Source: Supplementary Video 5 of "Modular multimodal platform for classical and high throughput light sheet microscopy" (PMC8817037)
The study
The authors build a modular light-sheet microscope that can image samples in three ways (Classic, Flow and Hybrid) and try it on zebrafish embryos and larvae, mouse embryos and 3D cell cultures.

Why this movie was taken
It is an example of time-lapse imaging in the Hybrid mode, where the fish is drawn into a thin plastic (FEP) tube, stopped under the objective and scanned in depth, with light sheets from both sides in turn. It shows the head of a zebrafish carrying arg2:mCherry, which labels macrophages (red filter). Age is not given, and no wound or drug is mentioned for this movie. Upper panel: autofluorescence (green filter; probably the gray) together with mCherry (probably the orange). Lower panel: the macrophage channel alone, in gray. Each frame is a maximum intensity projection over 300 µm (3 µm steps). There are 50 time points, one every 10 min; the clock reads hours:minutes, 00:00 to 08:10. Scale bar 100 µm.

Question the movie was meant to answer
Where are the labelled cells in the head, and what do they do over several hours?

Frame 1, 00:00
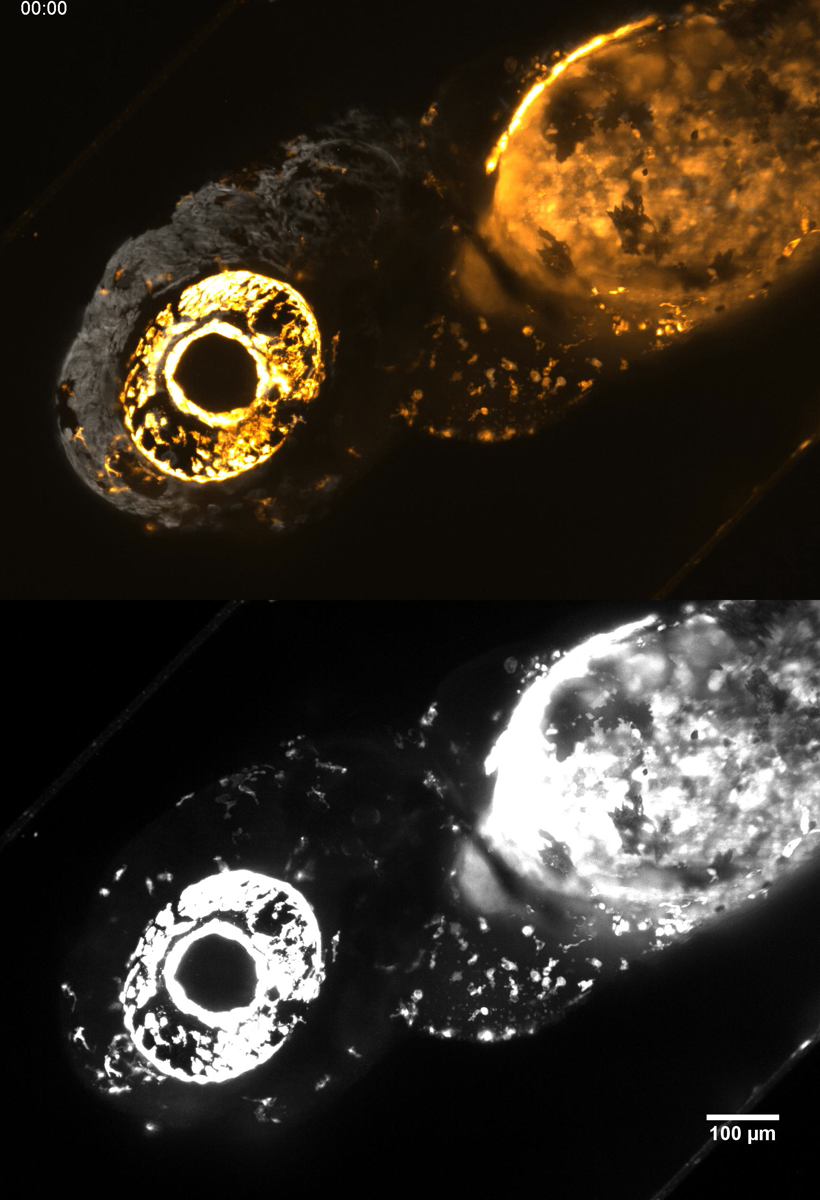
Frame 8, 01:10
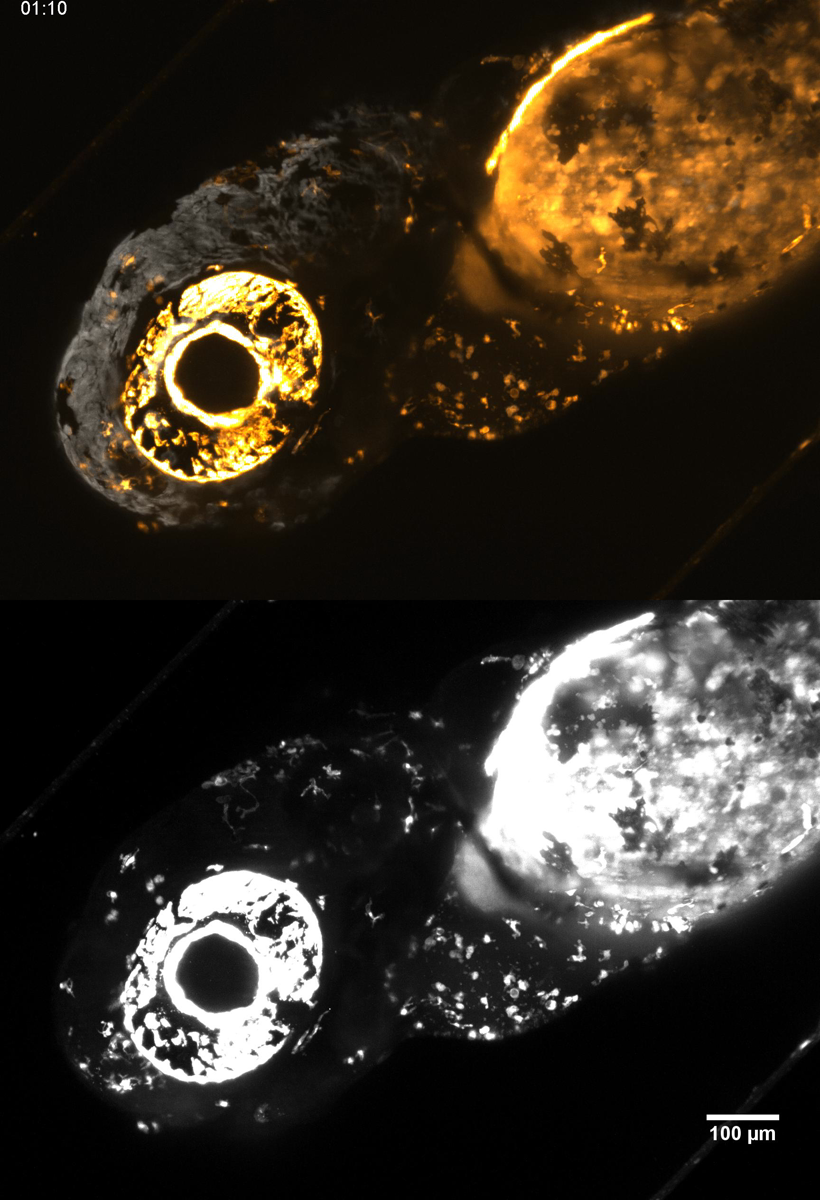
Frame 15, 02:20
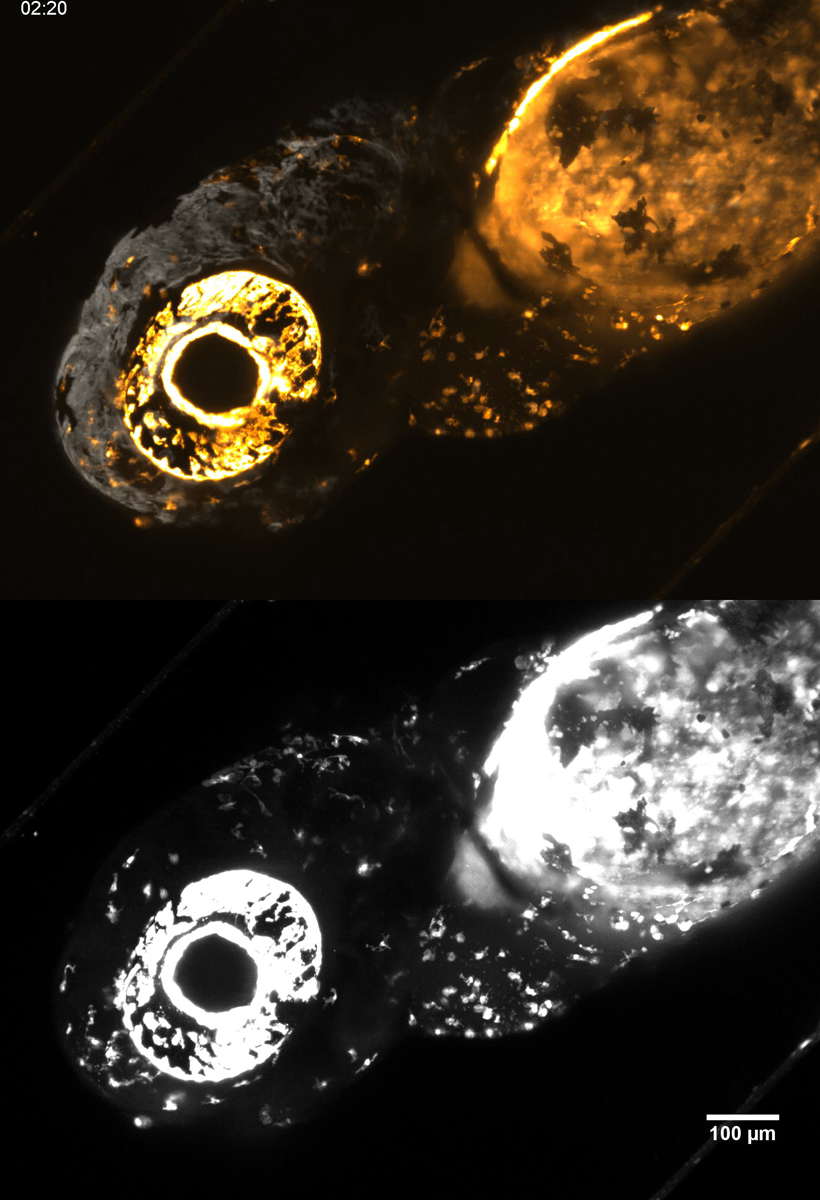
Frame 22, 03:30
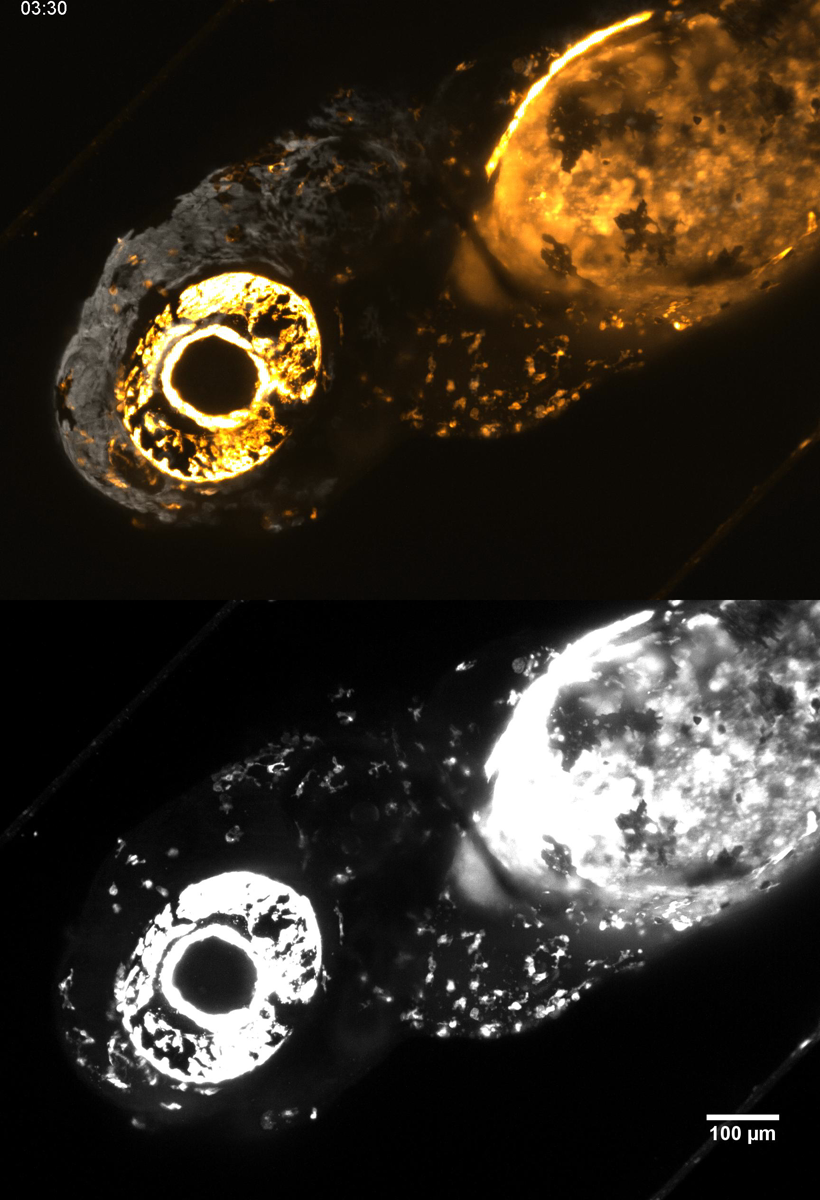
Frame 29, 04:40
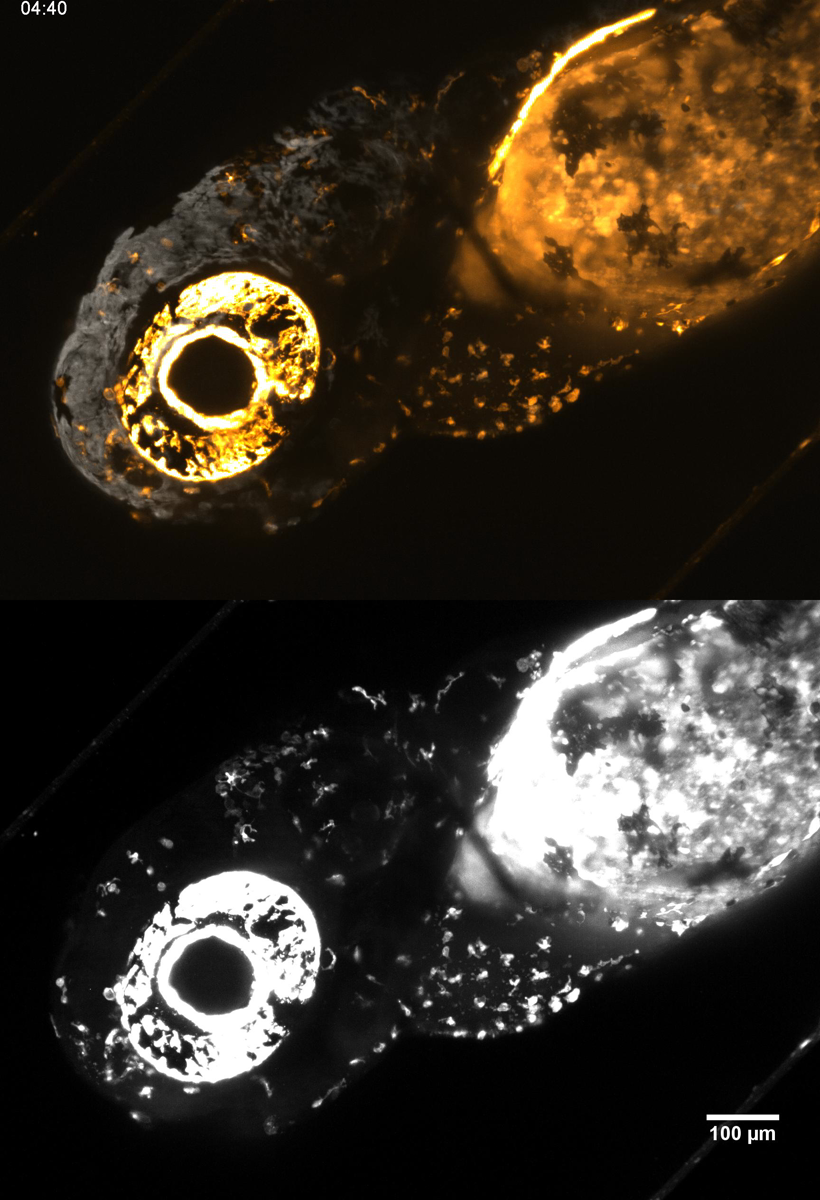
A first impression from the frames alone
A persistent macrophage docking site beside a stationary round body at the front edge of the yolk. Seen: a faint smooth disc, roughly 25-30 µm by eye against the scale bar, stays in the same place in nearly every sampled scan. Compact or branched mCherry cells lie against or just beside it almost throughout. Their shapes change: compact at 00:00, large and branched at 01:50, chain-like at 02:00, clustered again at 06:40. The long thread at 05:00 runs along the curved outline to this spot. The notes stress that no site is shared, so a constantly occupied small site is a possible exception. Inference: the disc could be a dying or extruded cell being inspected, a vessel opening or fin-base structure that serves as a niche, or a large labelled phagocyte. Overlap in depth could also produce the association.

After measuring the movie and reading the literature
Round body beside fin bud, no docking shown
In one young zebrafish, a round, faintly red body about 19 µm wide sits near the base of what is probably the fin bud for eight hours beside a patch of smaller bright bodies that moving labelled cells pass through, but the movie does not show that it attracts or holds them.

Tests that would settle the claim could not be run: there are no z-stacks, no second fish with this region, and no marker for ionocytes, vessels or death. What follows rests on one body in one fish.

The round body is real. It sits where the curved outline, probably the pectoral fin bud because an ear-like outline lies just in front of it, meets the yolk. It is visible in 50 of 50 scans, measures about 19 µm rather than 25-30, and keeps that size. It is not perfectly still: it shifts up to 29 µm, partly ahead of the upper yolk, and turns lobed in the last three scans. Its red signal roughly doubles while two reference regions fall slightly. Most of the clear early rise comes before any cell is seen on its free side.

The neighbouring 'macrophages' are a mixture. On the yolk side lies a patch of small round bodies that hold position for up to about an hour and a half, while branched cells come and go. So constant occupancy owes something to objects that are not visiting.

The controls point both ways. Labelled material lies within 30 µm in 50 of 50 scans, above all seven front-edge points (9-35 of 50), which favours a locally enriched spot. Six lower-edge points also reach 50 of 50, so it is not unique. On the free side labelled pixels appear in 12 of 50 scans, more than at five of seven displaced positions and fewer than at two toward the fin rim. This is crowding, not demonstrated docking; a 300 µm projection cannot show touch.

Identity is open. Its colour matches the labelled cells, not the green skin signal, though yolk is also orange. Two other small bodies in this fish hold still for hours; apparent cases at the snout proved to be the eye margin and are withdrawn. A published arg2:GFP line labels skin ionocytes over the yolk and not resting macrophages, but this fish clearly labels motile branched cells, so that pattern may not carry over. I lean to a resident non-motile cell (40%), with a corpse and debris (30%) or a rounded phagocyte (20%) close behind.

The paper does not mention the site; Figure 5J shows it without comment. Z-stacks with an ionocyte marker and a death dye would decide.

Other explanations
1. Dying or extruded cell with debris, inspected by macrophages (about 30%). For: mottled interior, adjoining small round bodies, enrichment above 7/7 front-edge points, bright cells over the patch around frames 30-41, lobed outline at frames 48-50. Against: no shrinkage over 8 h, signal rises, free-side contact in only 12/50.
2. Large rounded, debris-filled labelled phagocyte (about 20%). For: red colour as the labelled cells, mottled interior, drift of 29 µm, rising signal. Against: no protrusions and a nearly constant outline for about 47 frames.
3. Vessel opening or fin-base niche (about 3%). For: position. Against: a discrete bright body that moves relative to the yolk; no vessel marker.
4. Overlap in depth or display effect (about 7% for the disc itself; far likelier for apparent contacts). For: 300 µm projection beside a saturated yolk. Against: own edge and texture in 50/50 frames.
Docking as a behaviour: six other yolk-edge points are equally occupied and two positions toward the fin rim have more free-side presence, so the reader's refuting criterion is partly met; but the 7/7 front-edge comparison favours local enrichment, so a weak association is not excluded.

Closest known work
Nearest opened: PMC10163355 (keyword passages). arg2:GFP zebrafish at rest: signal in skin ionocytes over the yolk at 2-3 dpf; no overlap with macrophages or neutrophils at 2-5 dpf. Same: arg2-driven reporter, unwounded young fish, labelled non-leukocyte cells over the yolk. Differs: a GFP line, not this mCherry line; no time-lapse of a round body with moving labelled cells in the passages read. Left as new: only one unexplained round body followed for 8 h.
PMC3157436 (opened, keyword passages): ionocytes protrude between skin cells over the yolk at 3 dpf; no size or macrophages in those passages.
Abstract only: PMC4553390 (microglia engulf dying spinal neurons); PMC7612538 (Drosophila macrophage corpse clearance). Same general kind as rival 1, different setting.
Searches on hatching gland cells, fin bud and ionocytes gave no matching title or opening.

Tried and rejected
Retracted: the long stationary 'snout' runs (45, 38 and 23 detections) are the saturated eye margin, not cells, and the 30-detection lower-yolk run is the edge of merged saturated bodies. Only the dorsal-head body and one lower-yolk body survive.
First tracker seed off-centre, recentred. First occupancy mask split in many frames, replaced by a fixed mask. Disc template search scored the real disc at only 0.40-0.66 and responded to lettering, so it says nothing about other discs. Linking breaks in crowds; runs at the site are lower bounds. Hatching gland cell: considered from general knowledge, no literature link found. Otolith: rejected, since the ear-like outline lies elsewhere, near x 280-400, y 140-260.

